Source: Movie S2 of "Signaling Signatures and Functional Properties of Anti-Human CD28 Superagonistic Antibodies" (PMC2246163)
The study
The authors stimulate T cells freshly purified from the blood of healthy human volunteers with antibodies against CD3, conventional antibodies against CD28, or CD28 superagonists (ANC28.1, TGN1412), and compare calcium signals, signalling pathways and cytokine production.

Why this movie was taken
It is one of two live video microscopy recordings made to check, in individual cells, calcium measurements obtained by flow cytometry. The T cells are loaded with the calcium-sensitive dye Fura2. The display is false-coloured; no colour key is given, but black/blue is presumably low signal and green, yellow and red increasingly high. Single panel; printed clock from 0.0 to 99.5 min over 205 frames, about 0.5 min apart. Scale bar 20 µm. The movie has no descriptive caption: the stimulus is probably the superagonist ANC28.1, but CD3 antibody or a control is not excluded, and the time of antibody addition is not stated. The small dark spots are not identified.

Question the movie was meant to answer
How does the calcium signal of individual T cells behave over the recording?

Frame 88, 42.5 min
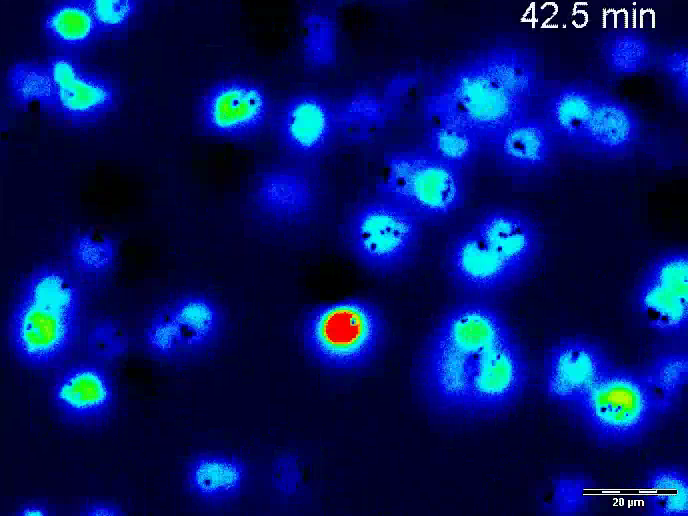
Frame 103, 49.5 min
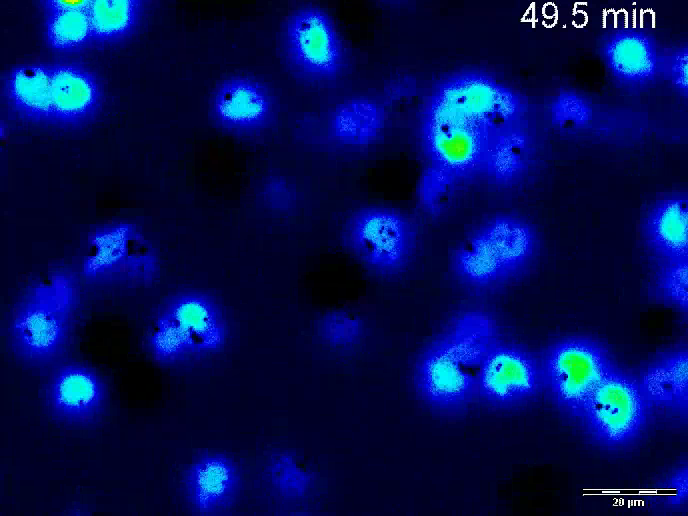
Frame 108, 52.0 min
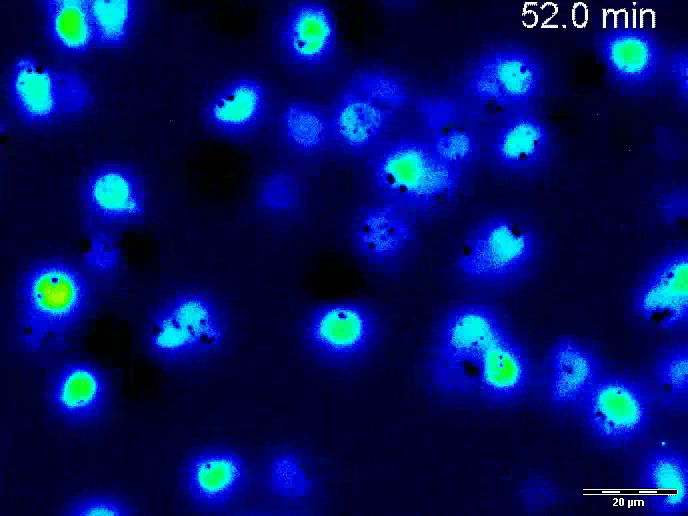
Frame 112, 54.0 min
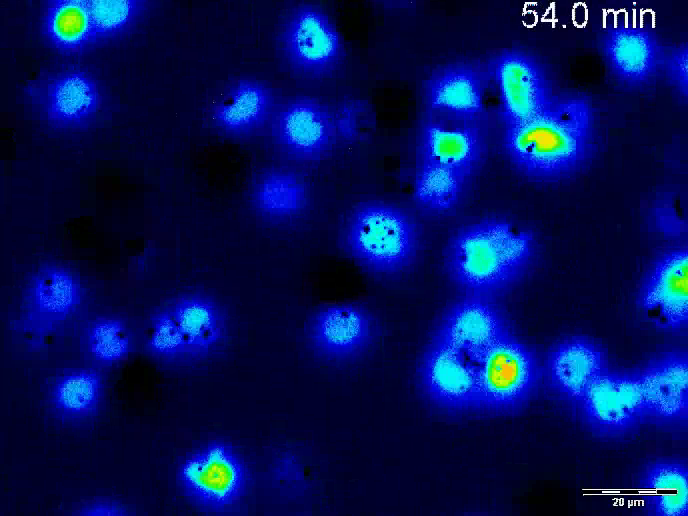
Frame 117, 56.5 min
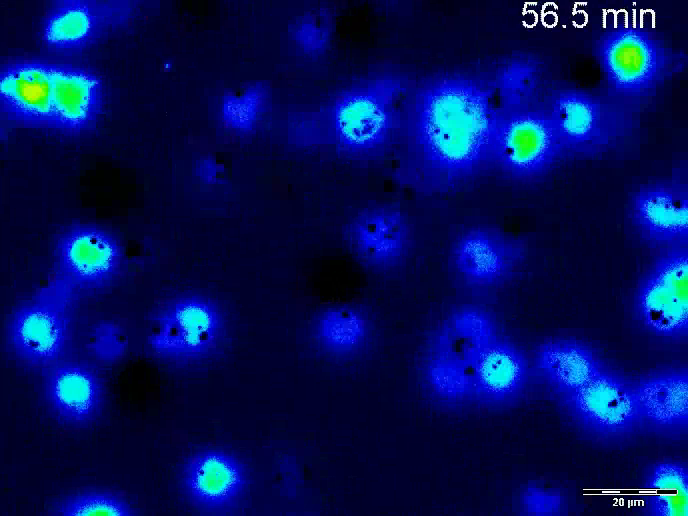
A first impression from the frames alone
Deep silence, darker than background, often comes just before very large rises. Seen in the notes and partly in the sheets: at least four cells lie darker than background and then become high or reach the top of the scale within about 0.5-3 min. At 99.5 min a dark patch again lies at the site of the lone cell below centre, under the permanent central patch, so this cell may be in the same state when the movie stops. Inference: a deep trough may be a distinct state, with strong PMCA/SERCA clearance and a refilled ER, that loads the cell for a larger next transient. Cells hovering just above background could have partly empty stores and smaller spikes. Against this, some dark patches become only moderately raised, and such dramatic cases are easy to pick out.

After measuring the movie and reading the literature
Dark T cells rarely jump to peak calcium
Some human T cells whose calcium signal falls to the dark level seen before their first response later light up strongly, but only 3 of 98 such dark spells were followed by a very large rise, and very large rises followed darkness no more often than expected for those cells.

Two limits come first. ER calcium and pump activity cannot be seen here, so the proposed mechanism is untestable, and the other movie's black background prevents a repeat. A modest effect on the next peak also remains open.

The first reader noticed T cells turning darker than their surroundings and then flaring. Three of four named cases are clear. The lone cell below centre sat near zero for six frames and reached the top of the scale three minutes later; the left member of the upper-left pair and the upper-right cell behaved similarly. The left patch is weak. The lone cell was dark again at the end. Empty areas almost never look this dark.

The generalisation to "often just before very large rises" fails. From about frame 76, 98 exits from darkness at 25 sites gave 62 peaks below 510 on a 1275-step scale and 3 above 1000. Of 55 peaks above 1000 after the opening quarter hour, 4 followed darkness, with 4.0 expected from how often those cells are dark; above 765 it was 12 of 177, with 12.8 expected. Neither depth nor length of the silence predicted the next peak. First responses out of darkness passed 1000 at 4 of 15 sites, against 6 of 26 other sites.

Some measurements lean the reader's way. Late in the movie, dark troughs preceded slightly higher peaks than shallow troughs in the same cells (474 versus 421, p 0.04). The median post-dark peak exceeded surrogates (p 0.01), although time reversal kept most of the difference. Matched by cell and trough length, peaks were 7-18% higher after dark, at p 0.08 to 0.53, and over the whole movie 4 of 53 against 0 of 46 passed 1000. This is too weak to claim and far short of the dramatic rises described.

Darkness most likely means rest. Fifteen of 41 sites were dark before their first response, and in 11 sites compared with themselves later troughs were lower in only 3. The display is clipped at zero, however, so a level below rest could be hidden. Rises are more abrupt than falls, and no peak above 1000 was followed by dark within three minutes, against 4.0 expected. That asymmetry probably makes dark-to-bright jumps memorable, which is inference.

The paper plots population calcium, not single cells, and uses the movies only as confirmation. T-cell oscillations and store refilling are established. Verdict: real but selected examples; no demonstrated association with very large rises; store loading unsupported.

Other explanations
1. Deep silence as a store-loaded state that enlarges the next transient (about 8%). ER calcium and pump activity cannot be tested in this movie. For: the small late excess over dim troughs; 18% in the cell- and length-matched test, p 0.08 over the whole movie, and 4 of 53 versus 0 of 46 above 1000. Against: p 0.20 over the whole movie without length matching; no excess above 1000 from about frame 76 (0.036 versus 0.042), and the rank difference shrinks from 0.073 to 0.017 when a clear rise is required; no effect of duration. A planted 20% gain gave rank difference 0.224 against the observed 0.088.

2. Statistical selection: noisy crossings of the threshold and regression to the mean give dark troughs the small excess (about 65% as its main cause). For: time-reversed traces give 0.050-0.060 against 0.073, and spectrum-matched surrogates p 0.075. Against: the median post-dark peak alone exceeds the surrogates (p 0.01), and so do dim troughs for peaks above 1000.

3. A different unlit cell at the site, or focus change (about 5% for lone and corner cells, 25% for the left patch). Crops show lone and corner cells brightening in place and the left patch shifting.

4. Compression or display artefact (about 3%). Patches are cell-sized, last several frames, and are almost absent from empty sites.

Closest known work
- PMC10641176 (nearest opened; passages): Fura-2 oscillations in single anti-CD3-stimulated Jurkat T cells, CRAC entry and STIM-dependent ER refilling. Same: oscillating single T cells and refilling. Different: cell line and stimulus; no relation of trough to next peak in the passages read.
- PMC10754692 (passages): store depletion and slow refill model for HEK spike intervals. Same: store logic. Different: intervals, not peak height.
- PMC3776162 (passages): T-cell calcium model with PMCA clearance and SERCA refill; cites clearance below baseline in calcium-free medium. Different: no repeated-spike statistics in the passages read.
- PMC2216848 (Dolmetsch and Lewis 1994): probably closer, but could not be opened; known only through citation in a check.
Left as new: nothing established.

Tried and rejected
- Regression of each peak on the preceding minimum over all local minima: positive (rho 0.64 pooled, 0.54 within cell, 41 of 41 sites), opposite to the hypothesis, but driven by slow baseline shifts, so weak as a refutation.
- Trough length without cell matching: 464 versus 273 for runs of 5 or more frames (46 dark, 17 dim) favours the hypothesis; with cell matching it fell to 7-18% and p 0.08 or more.
- Surrogates: rank difference p 0.075; median post-dark peak p 0.01, which favours the hypothesis.
- Could not be run: calibrated calcium, ER calcium, true tracking of mobile cells, dark state in S1.

